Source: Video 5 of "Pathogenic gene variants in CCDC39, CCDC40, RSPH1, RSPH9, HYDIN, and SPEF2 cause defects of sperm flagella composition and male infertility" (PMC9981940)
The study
The authors examine semen from men with variants in genes for three parts of the axoneme, the microtubule core shared by motile cilia and sperm tails: the axonemal ruler, the radial spoke head and the central pair apparatus. They use semen analysis, high-speed video, immunofluorescence and electron microscopy.

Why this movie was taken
RSPH1 is a radial spoke head protein known from human airway cilia. The movie most likely shows sperm from OP-3957 II1, a man with primary ciliary dyskinesia and a homozygous RSPH1 splice-site variant (c.501+2dup). The file has no caption; the man is inferred from file number and order in the text, and could instead be OP-3257 II1 (homozygous RSPH1 c.680dup). Single greyscale panel, no fluorescent marker described for these videos. According to the methods, 10 µl of liquefied ejaculate was filmed at 37°C with a ×20 or ×40 objective magnification. Frame interval and scale are not given; 130 frames.

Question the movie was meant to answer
Do the sperm of this man move, and if so, how do their tails beat and how do the cells travel?

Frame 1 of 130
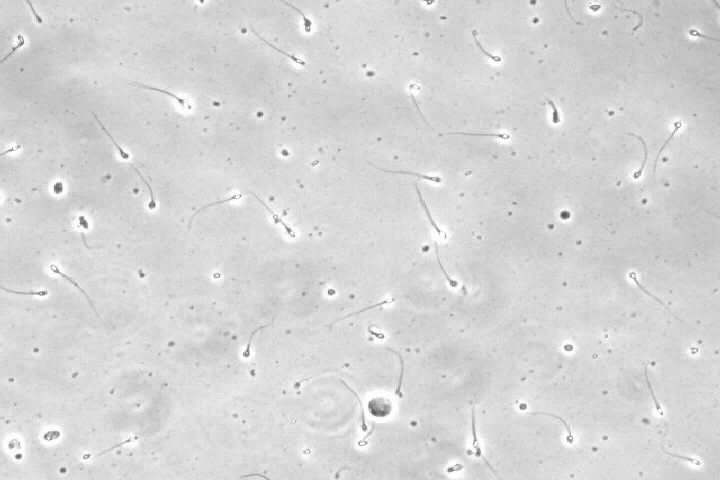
These are human sperm in liquefied ejaculate, each with a compact head carrying the paternal genome, a midpiece packed with mitochondria, and a long flagellum built around a 9+2 axoneme. In a normal tail, dynein arms use ATP to slide neighbouring doublet microtubules. Radial spokes, reaching from the doublets to the central pair, help determine which dyneins pull and when, so that sliding becomes a bend travelling from the midpiece toward the tip and pushes the cell head-first. RSPH1 sits in the spoke head, the contact with the central pair. This man probably carries a homozygous RSPH1 splice variant, so the movie asks whether his tails can still bend, pass bends along and move the cells.

Most sperm have assembled long tails, so flagellum formation has not failed broadly, although one cell has a conspicuously short, thick tail, and a large round cell, perhaps a leukocyte or immature germ cell, lies among them. Most flagella are nearly straight or hold one shallow arc, with few showing the paired opposing bends of a vigorous beat. That would suit stillness or a stiff, low-amplitude beat, but a single frame can also catch a moving tail between bends, so motility remains undecided. Phase contrast shows tail shape, not whether spokes are missing.

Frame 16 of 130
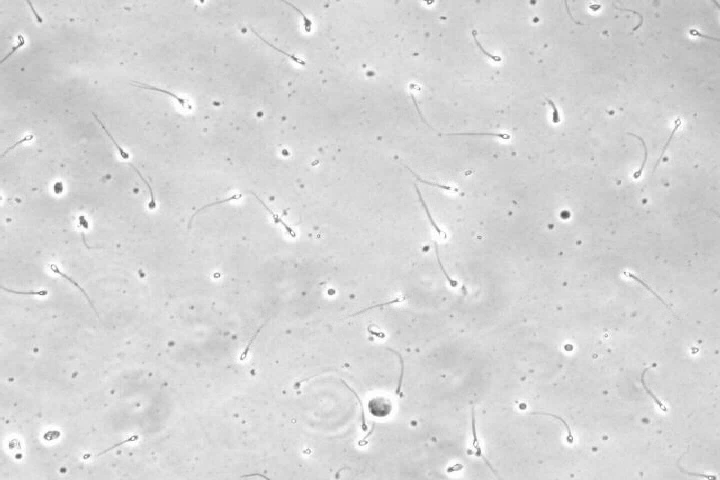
A minority of these sperm are alive and swimming, which settles the question left open at frame 1. Several cells advance head-first while most sperm and the nearby particles stay put, so flagella drive the movement, not fluid drift. The fastest, at the lower right corner, gains more than two head lengths and reaches the edge of the field. Its tail makes the deepest bends here: a bend formed near the head moves toward the tip while the opposite bend appears behind it, so dyneins on alternate sides take turns and bends are passed along the axoneme. The central and left-edge swimmers gain one to two head lengths; others barely shift.

The central swimmer's tail curves one way, reverses, then curves back as the head swings, with shallower bends. Another cell's head alternates between dark and bright-rimmed, suggesting that its flattened head is rolling or tilting.

If RSPH1 is lost here, the remaining spoke structure still permits a travelling beat in at least one cell. The motionless majority could have paralysed axonemes or be dead; this view cannot separate them.

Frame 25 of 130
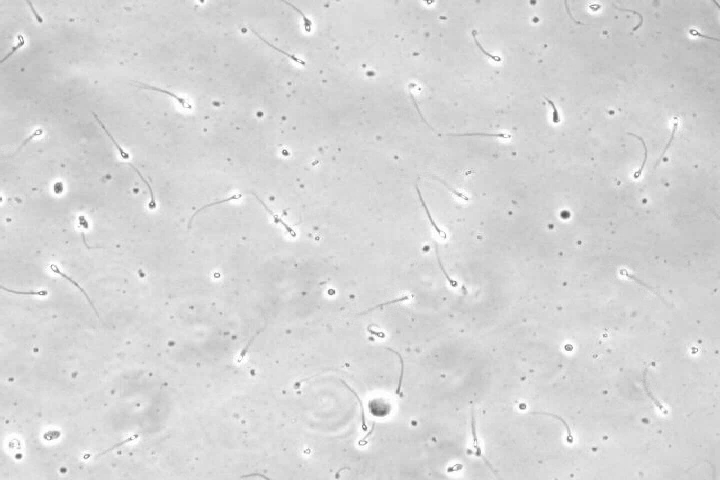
Beating and travel are separating among these sperm. The lower-right corner swimmer has carried its head out of the field, with only tail still in view at the edge, so vigorous swimming exists in this sample. The swimmer just above the stationary cells near the centre gains about one to two head lengths as its tail straightens and arches again; the left-edge sperm and the one above the folded-tail cell gain about a head length. The left-edge tail almost stops for a few frames before bending again, so its beat comes in bouts.

The sperm to the left of the large round cell is more telling. Its tail curves to one side, straightens, then curves sharply to the other, while its head shifts less than half a head length. Its bends start near the head and reach the outer tail a frame or two later, so its dyneins both bend the tail and pass the bend along. Little travel therefore need not mean failed bend passage; drag at the glass, or strokes that nearly cancel, could waste the work. Its head again alternates between dark and bright, which supports rolling or tilting coupled to the beat.

Most other sperm keep the same tail shape, so the motile fraction remains a minority.

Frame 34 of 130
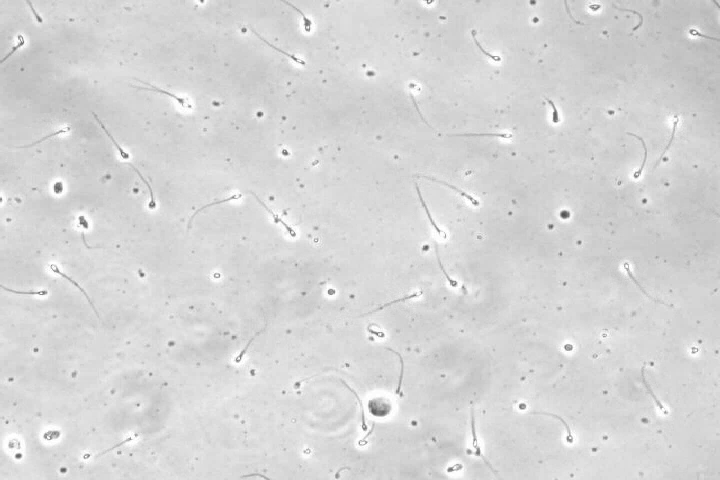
The left-edge sperm is now the best swimmer in view, advancing about three head lengths with head in front, more than in the previous interval. A bout of strong strokes drives this: its head swings to one side, then back, as a deep bend formed near the head moves outward, becomes a distal hook and gives way to the opposite bend. Dyneins on both sides of the axoneme therefore take turns, and the bends travel toward the tip. If RSPH1 is lost, that coordination is not abolished in this cell.

The central swimmer and the one above the folded-tail cell gain only about a head length or slightly more. The sperm left of the round cell again bends and alternates head brightness. It moves only a fraction of a head length in this interval, but has crept about one head length head-first since frame 1, so it is not held fast by its head. Motile cells therefore differ widely in how well bending becomes thrust, while most neighbours remain still, their tail curves unchanged.

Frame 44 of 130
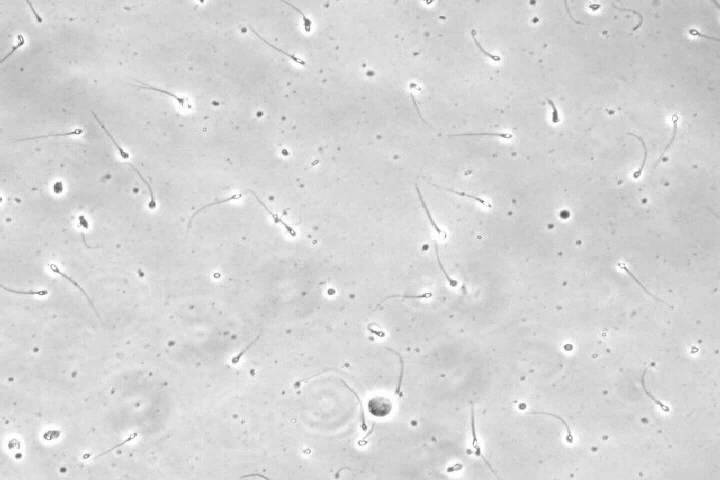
The sperm above the folded-tail cell now beats rhythmically, with travelling bends. Its tail arches one way, curves the opposite way and returns about once every four to five frames, its head swinging with it. Each bend appears near the head first and reaches the outer tail about a frame later. Alternate sides of its axoneme therefore take turns with regular timing, and bends are passed from base to tip. It gains about a head length here, roughly half a head length per cycle. Without the time between frames this gives no frequency in seconds.

The left-edge and central swimmers each advance roughly one to two head lengths, so the left-edge cell's earlier lead was not sustained.

On the right, at least two sperm I had counted among the quiet cells deepen or relax their tail curves. The lower one has crept about one and a half head lengths since frame 1. The active fraction is therefore larger than the fraction that swims well. Defective spoke signalling could leave such beats weak, but drag on heads near the glass would also explain them. Most other tails remain fixed.

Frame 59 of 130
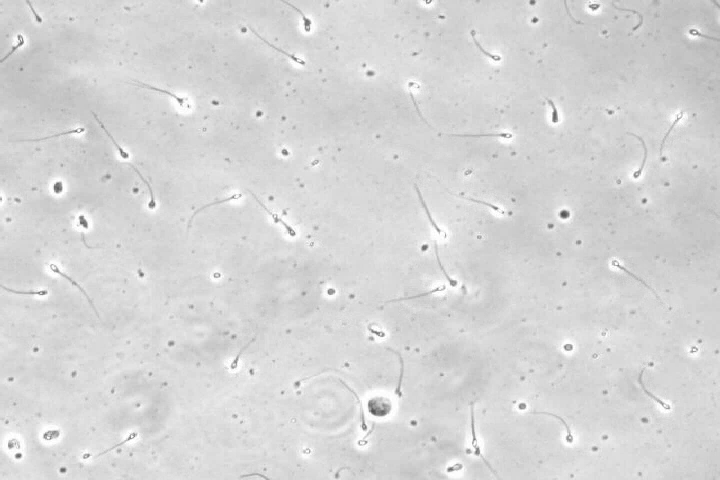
These axonemes now separate into steady beaters and one that stops and starts. The central swimmer and the sperm above the folded-tail cell each gain a little under two head lengths, at close to their earlier pace per frame, their heads swinging as the tails arch, straighten and bend again. The central swimmer's tail passes through a shallow S, so opposing bends still coexist along it. The left-edge sperm, earlier the best swimmer, gains half a head length or less because its beat pauses: for about seven frames its tail holds one gentle arc with almost no change, then resumes with shallow bends. Its stall therefore begins in the flagellum, not only in drag on a beating cell. A pause in dynein activity or transient sticking of the tail could cause it.

On the right, two tail-beating sperm, one higher and one lower, creep head-first by somewhat less than a head length, carrying their tails along. They are weakly progressive rather than firmly stuck, which fits weakened spoke–central pair coordination without proving it. The cell left of the round cell also creeps by about half a head length, and most others remain still.

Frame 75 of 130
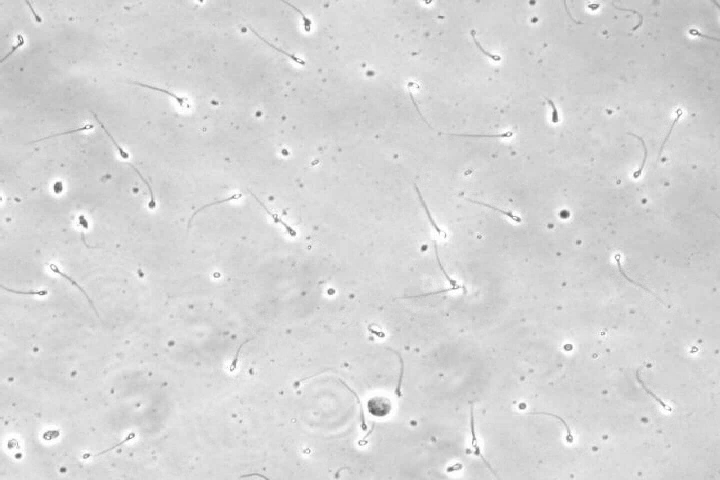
These beating sperm can stall and then start travelling again without any lasting loss of tail function. The left-edge cell moves little at first, with modest tail strokes, then a short bout of strong strokes carries it about one head length in all, onto a slightly more upturned heading, before the tail falls quiet again. Its earlier stall was therefore neither permanent attachment nor a failing axoneme; its travel follows bouts of beating.

The central swimmer and the sperm above the folded-tail cell each gain a little under two head lengths. The latter keeps its rhythm of about four to five frames per cycle, with bends still passing toward the tip. The central swimmer's head alternates between bright and dark, so rolling or tilting is not confined to the cell left of the round cell. The other swimmer's head now overlaps that of an immobile sperm, which is not visibly displaced; they may lie at different depths.

On the right, the lower creeping cell moves head-first by roughly half a head length as its tail bows, again weak thrust. If RSPH1 is lost, regular travelling bends can survive in some of these axonemes, while others beat intermittently or weakly.

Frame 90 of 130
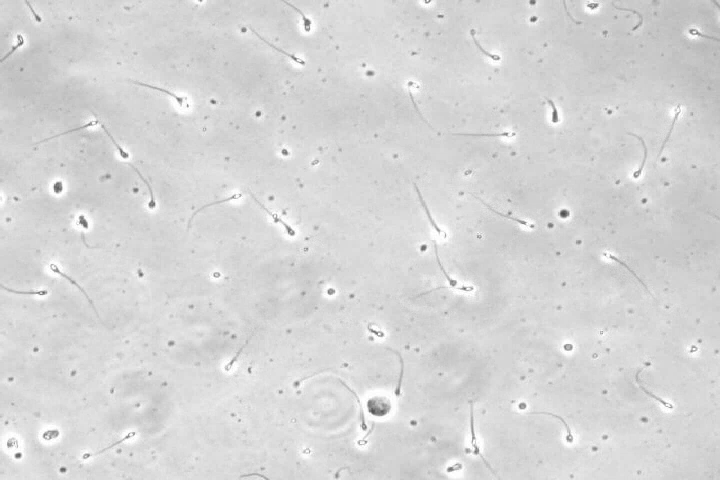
The left-edge axoneme again works in a single burst. Its tail keeps nearly the same gentle arc for about ten frames, then throws a sharp bend near the head with an opposite bend farther out. The bend runs off the tail within two or three frames and the head jumps by more than half a head length, onto the tail of an immobile sperm in this view; then the tail is quiet again. One strong cycle thus moves the cell, so the limit here is how often the beat starts rather than whether it can form a bend.

The swimmer above the folded-tail cell clears the immobile sperm it overlapped, gaining one to two head lengths while its tail repeatedly bends and straightens. The neighbour's head is not visibly displaced, so the two probably lay at different depths, or touched without sticking. The central swimmer adds about one and a half head lengths.

The lower creeping cell on the right does better than before: it gains about one head length and swings its heading as its tail alternates between bowed and straight. Its head changes from round to narrow, suggesting that rolling or tilting accompanies the turn. Weak thrust is therefore not a fixed property of that axoneme. The cell left of the round cell shifts half a head length at most, and most sperm stay still.

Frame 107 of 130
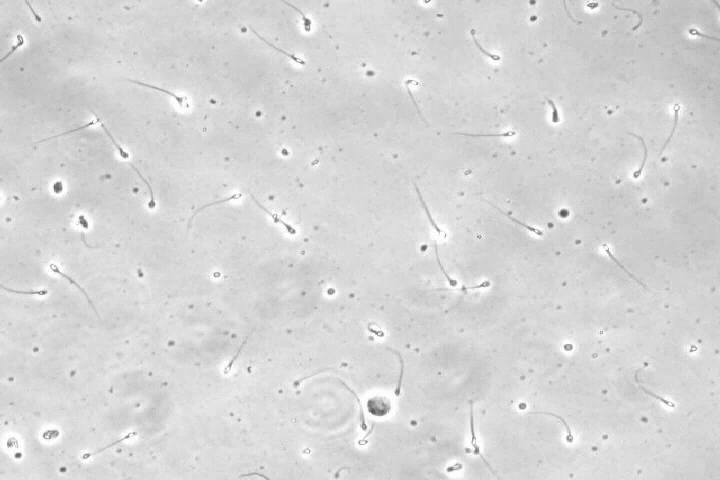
Tail bending in these sperm still produces unequal travel. The swimmer above the folded-tail cell moves fully clear of its immobile neighbour, gaining between one and a half and two head lengths as its tail straightens and rebends. The central swimmer gains about one, its tail straightening and bowing while its head narrows and widens; for a few frames its tail too hardly changes shape, then beats again.

The lower creeping cell on the right gains less than a head length but turns: its tail goes from curved to nearly straight as the head alternates between narrow and round. Some of its work therefore seems to go into rolling and swinging rather than forward thrust. The higher cell on that side changes its tail from straight to bowed with hardly any travel, and the cell left of the round cell still flexes with little travel.

The left-edge sperm has stalled again. Its tail is almost motionless for the first ten frames, apart from a brief bout later, and its head stays over the immobile neighbour's tail. Contact could now hold it, but its beat had already paused before this overlap, so an intermittently silent axoneme remains the simpler reading; RSPH1 loss is one possible cause.

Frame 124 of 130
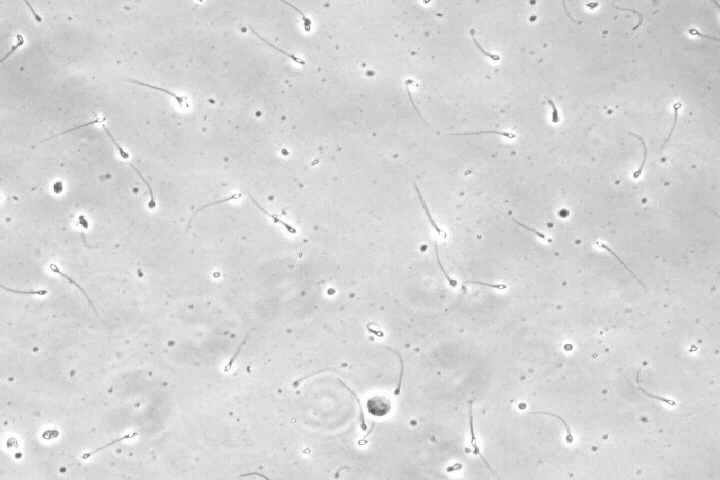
The sperm that could swim are still swimming, and the slow or stalled ones have not improved. The swimmer beyond its immobile neighbour gains nearly two head lengths. Its head swings up and down about once every four frames as the tail bows one way, then the other, so dynein switching still produces thrust in this cell. The central swimmer gains somewhat more than one head length.

The creeping cell on the right gains less than a head length. Its head goes from narrow to round and back while its heading swings away and returns, probably spending work on rolling and yaw. The sperm with the hooked tail nearer the lower right beats far more slowly: one hook fades near the tip while a new bend to the same side forms nearer the head and moves outward, about one cycle in this interval, with almost no travel. Its axoneme can therefore pass a bend along, but slowly and to one side, a beat that gives little thrust. The left-edge cell remains stalled, with only shallow strokes.

The movie thus shows motile tails in a minority, from steady travelling beats to slow or intermittent ones. If RSPH1 is lost, the remaining structure permits beating but may regulate it unevenly between cells; glass drag and dead cells could also contribute.

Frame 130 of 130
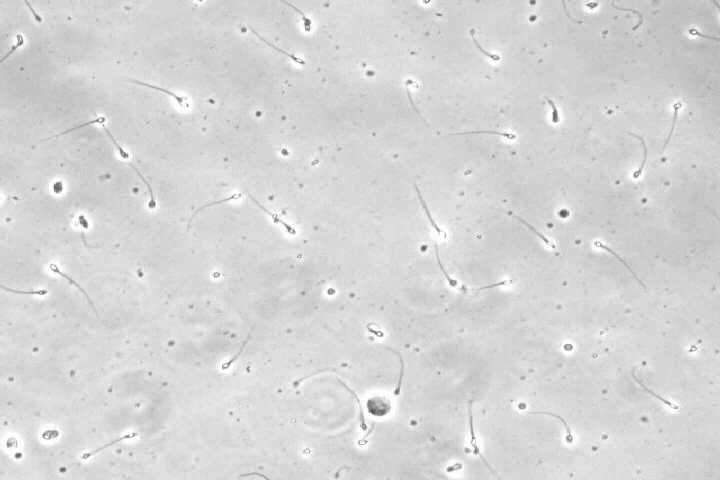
The active axonemes are still cycling at the end of the movie. The swimmer beyond its immobile neighbour swings its head down, up, down and up again as its tail switches from one bow to nearly straight to the opposite bow, about one and a half cycles in six frames. It nets a little under one head length, which keeps to its earlier pace over so short an interval. The central swimmer also gains a little under one head length while its tail goes from nearly straight to gently arched.

The hooked-tail sperm nearer the lower right is finishing its slow cycle: the bend moves from mid-tail to near the tip, the inner tail straightens and the head moves forward about half a head length, part of it the swing of the stroke. The cell left of the round cell flexes nearly in place, and the left-edge cell remains stalled.

These cells thus retain dynein-driven bending, alternation and, where it can be followed, passage of bends toward the tip. Poor spoke–central pair coordination, if RSPH1 is lost, could explain the slow and intermittent beats, but not every cell shows them. The motionless majority remains unexplained without a viability test.

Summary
Sperm swim when dynein arms slide axonemal doublets and radial spokes, working with the central pair, turn sliding into travelling bends. At frame 1 most sperm carried long tails. Through frame 130 most of the roughly 40 stayed still, while about eight beat clearly and about four more only quivered in place. The central swimmer and the one above the folded-tail cell each advanced nearly two tail lengths at a fairly steady pace. The latter bent alternately to each side about once every four to five frames, with bends passing from head toward tip. The fastest sperm, at the lower right corner in frame 1, made deep travelling bends and had taken its head out of the field by about frame 19. The left-edge sperm gained most of its distance by frame 34, then advanced in bursts separated by pauses in which its tail hardly moved (48–54, 75–84, 89–100). Several cells only crept, including the one left of the round cell, which gained about two head lengths overall.

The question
The movie answers it partly. Some sperm clearly move: frames 1, 34, 59, 107 and 130 show head-first travel past stationary neighbours. Their tails bend both ways, with mostly shallow arcs, some S-shapes and occasional hooks, and in the best-followed cells the bends travel toward the tip (5–6, 25–27, 39–48). Travel ranges from sustained to stop-and-go to barely creeping, and most cells stay still. If this man lacks RSPH1, its loss does not abolish beating or bend propagation. Without a frame interval, scale or known control, neither speed nor frequency in seconds can be given, and with only four to five frames per cycle faster components could be missed. The cause of immobility and the man's identity also remain unresolved.

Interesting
Beat rhythm differs between sperm from one man: regular and fast in the swimmer above the folded-tail cell, slow in the hooked-tail sperm (about 13 to 20 frames per cycle), and in bursts in the left-edge sperm. I am confident of the variation and of the pauses; the cause is a guess. Residual normal splicing, unequal spoke assembly, cell ageing or transient sticking could explain it. RSPH1 transcript analysis, and staining of individually tracked sperm, would test it.

Several beating cells have heads that alternate in brightness or apparent width, probably because they roll or tilt. Normal human sperm also roll as they swim (PMC10729817), so this need not reflect RSPH1. In airway cilia lacking RSPH1, some regions beat in a circular pattern instead of a plane (PMC4049301). Fast three-dimensional imaging beside control sperm would show whether these tails differ.

Long tails are notable if RSPH1 is lost, because the mouse protein is reported as essential for forming the sperm flagellum (cited in PMC4049301). Residual protein or a species difference could explain it.

The left-edge sperm's head reaches an immobile neighbour's tail at about frames 86–88 and stays over it. Contact may hold it, but its tail had already paused at 48–54, before any overlap. I am confident of the overlap in view, not of touching. Depth-resolved imaging at lower sperm density would test this.

